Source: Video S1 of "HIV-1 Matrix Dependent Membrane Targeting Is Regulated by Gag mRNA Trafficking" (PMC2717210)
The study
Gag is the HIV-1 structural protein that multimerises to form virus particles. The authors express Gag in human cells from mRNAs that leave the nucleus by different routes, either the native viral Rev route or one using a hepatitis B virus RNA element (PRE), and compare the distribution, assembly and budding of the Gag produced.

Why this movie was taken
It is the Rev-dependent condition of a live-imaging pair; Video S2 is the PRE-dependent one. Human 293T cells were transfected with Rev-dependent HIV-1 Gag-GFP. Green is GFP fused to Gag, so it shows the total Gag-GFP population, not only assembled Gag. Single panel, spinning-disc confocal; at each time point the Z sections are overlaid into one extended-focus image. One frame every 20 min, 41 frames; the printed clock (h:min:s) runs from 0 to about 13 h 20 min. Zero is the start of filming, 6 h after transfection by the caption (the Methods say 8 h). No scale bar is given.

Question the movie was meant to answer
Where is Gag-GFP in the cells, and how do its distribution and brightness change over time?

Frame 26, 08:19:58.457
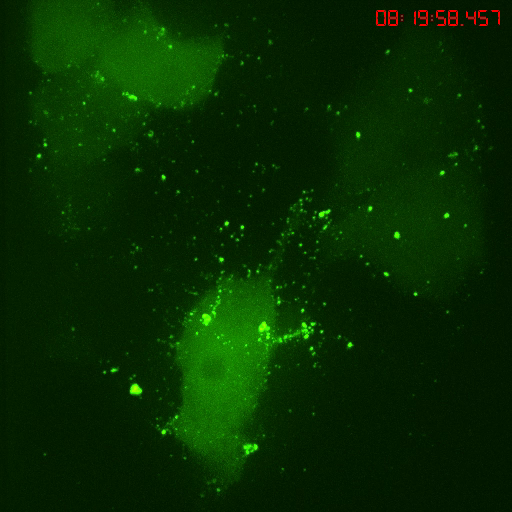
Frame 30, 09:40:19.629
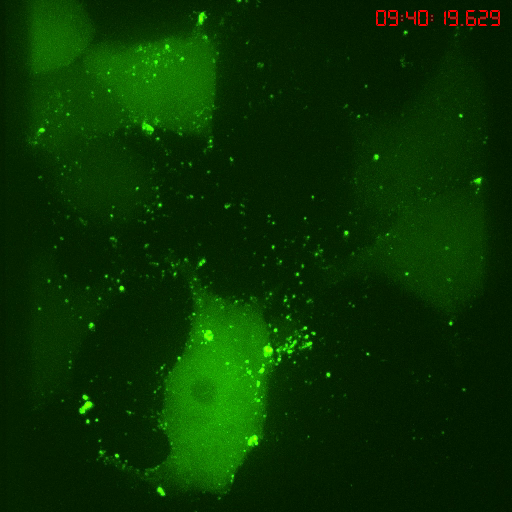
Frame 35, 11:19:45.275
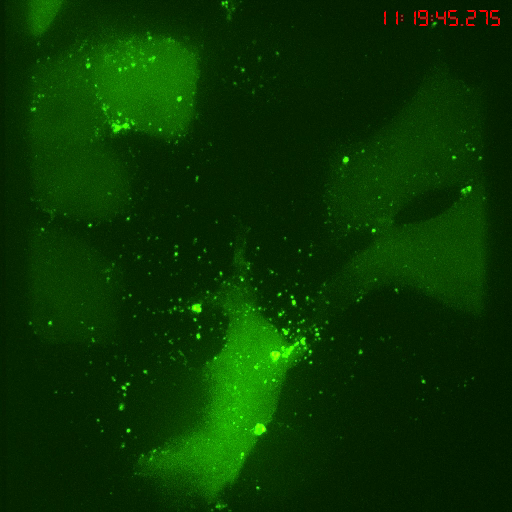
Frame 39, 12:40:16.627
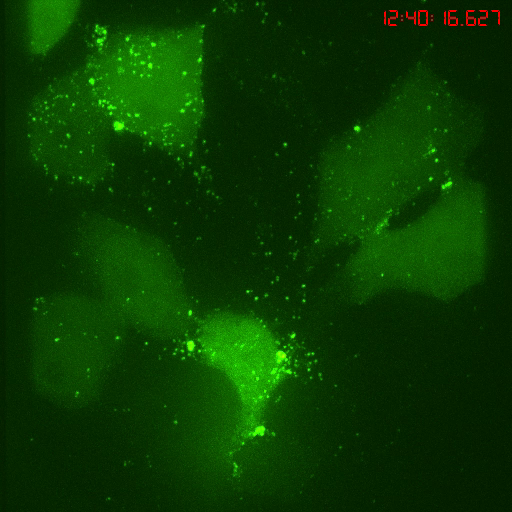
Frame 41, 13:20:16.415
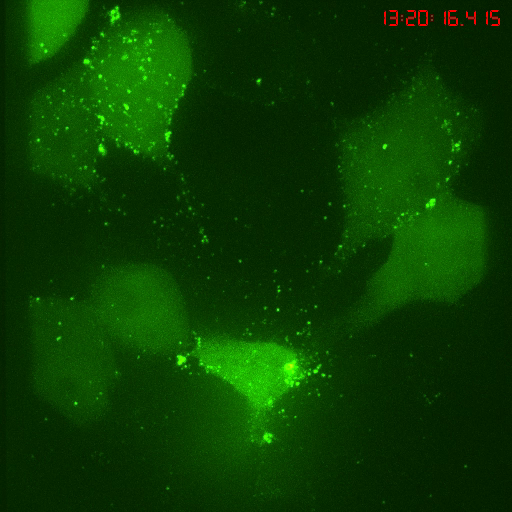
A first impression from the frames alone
Some cells given the Rev-dependent construct look PRE-like: smooth soluble Gag with few puncta. Seen: several late starters reach diffuse brightness above that of the central cell at 0 h yet carry few puncta, while cells of similar brightness in the upper pair carry many. Inference: cells given one construct may divide into assembling and poorly assembling states. Cells starting late may lack time, membrane lipid or enough Rev-exported genomic RNA, or may make Gag from a different RNA pool. If so, export route may shift the share of cells in each state rather than set it for every cell.

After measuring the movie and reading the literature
Neighbouring cells gain or lose viral Gag spots
In one field of cells given the same HIV Gag construct, soluble Gag rose while 2 of 7 measured cells lost bright assembly-like spots, 3 gained them, 1 barely changed and 1 cell cut by the image edge stayed almost spot-free for hours.

Tests that could not be made come first: there is no second Rev-dependent movie, no RNA, Rev or lipid marker, no z planes, and 20 min steps rule out following single puncta. Everything below is seven outlined cells in one field.

The reader saw that some Rev-dependent cells look smooth like PRE cells although their soluble Gag is considerable. This holds for two of the three named cells. In frames 38-41 the lower right cell R2 has 0.25 interior spots per 1000 px2 and the left-hand cell L2 0.41, at diffuse level about 55; the upper right cell R1 has 1.38 and the upper-left cell U1 3.95 at about 43. The third, L3, is about as spotted as R1. Real puncta pasted into R2 and L2 are recovered at 84-97%, so contrast does not explain the gap.

The history changes the meaning. R1 and R2 emerge together at frames 10-13. R2 then carries 9-13 interior spots per frame in frames 17-24 but 2 in each of the last four, while R1 rises to 15-20. R2's cell edge stays as sharp. On its side away from the central cell R2 began well above empty field and ended at its level. Across the seven cells, 2 fell, 3 rose, 1 was flat and U0, at the image edge, had almost none for about 8 h. A permanent split into assembling and non-assembling cells is not supported; U0 is the only candidate, is clipped, and gains a few spots at the end.

Some results go against a clean loss. Dim spots remain in R2 (0.65 at a low threshold), the ring around it lost spots in parallel, and L2's fall rests on few spots and partly recovers. Spots on a surface outside the stack, or particles stuck to R2, are not excluded.

The likeliest explanation, inferred, is a shifting balance of assembly and loss. Nothing here tests export route, RNA or Rev. Dim PRE cells score 0.01-0.22, so late R2 resembles them in number only.

The paper reports early puncta in all 30 tracked Rev cells and plots level at first puncta; Fig 1 prints these cells uncommented. Asynchronous assembly, variable onset, decaying clusters and induced lattice loss are known. What is left is a modest case: adjacent, co-onset cells with opposite later puncta histories.

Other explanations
1. Late starters lack time. For: L2 and L3 appear late. Against: R2 is as old as R1 and loses spots it had; L3, also late, is not poor. About 10% as main cause.
2. Geometry or z coverage. For: R2 shrinks from about 14k to 9.5k px and D rises; z range is not given. Against: edges no blurrier, and shrinking alone would raise density while raw counts fell 9-13 to 2; compact U2 is spot-rich. Spots on a top surface outside the stack are not excluded. About 20%.
3. R2's early spots were particles from the central cell. For: ring density matched the cell and fell with it. Against: far side 1.66 vs 0.11 in empty field (29); with neighbours and clumps excluded, nearby field is 0-0.5 vs 0.84-1.38 inside in frames 17-24 (39). About 15%.
4. Lost contrast. Against: 84-97% recovery of transplanted puncta (28). About 3%.
5. Stable PRE-like state from low Rev or another RNA pool. For: U0 only, cut by edge, with a few spots at the end. Against: R2 and L2 were punctate first. About 10%.
6. Membrane-lipid shortage: by analogy with PMC5495570 only; untested.

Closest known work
Nearest: PMC2717210 (source, opened). Same cells; early puncta in 30/30 Rev cells and spread at onset. Left as new: puncta histories afterwards, with adjacent co-onset cells parting.
PMC2766258 (passages opened): HeLa; sites accumulate over 1-2 h; clusters rise, plateau and decay; intensity differs between cells. No many-hour loss per cell in the passages read.
PMC3386619 (review, passages opened): assembly and release are not synchronous between or within cells.
PMC4829213 (passages opened): single-cell Gag-CFP and RNA for >24 h; VLP times 20.3 +/- 8.07 h (RRE+Rev) and 16.7 +/- 8.06 h (4xCTE), so wide cell variation in onset is known.
PMC9145009 (passages opened): per-cell heterogeneity, possibly plasmid uptake; Gag signal without Rev in about 10% of cells with no assembly. Close to a smooth subpopulation, but without Rev.
PMC5495570 (passages opened): induced PI(4,5)P2 depletion removes formed lattices; restoring it brings assembly back.
PMC7351720 (abstract opening only): overexpressed CCDC8 causes endocytosis of assembled Gag.

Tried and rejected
Saturation, noise spots and contrast loss (inverted image and transplants): rejected. Threshold: the order holds at 9-26, but the gap and R2's loss shrink at 9. Field debris: tested on R2's far side and against nearby field; not excluded for particles stuck on the cell. In-plane blur: rejected. Age alone: rejected by R1/R2. Diffuse level alone: rejected by similar-D cells. Not possible here: a second Rev field, RNA/Rev/lipid stains, z planes, single-punctum tracking. Checks gave no usable output; rerun as 28. An earlier draft's stable "gain and loss" reading of U1 was narrowed to a pooled rise.

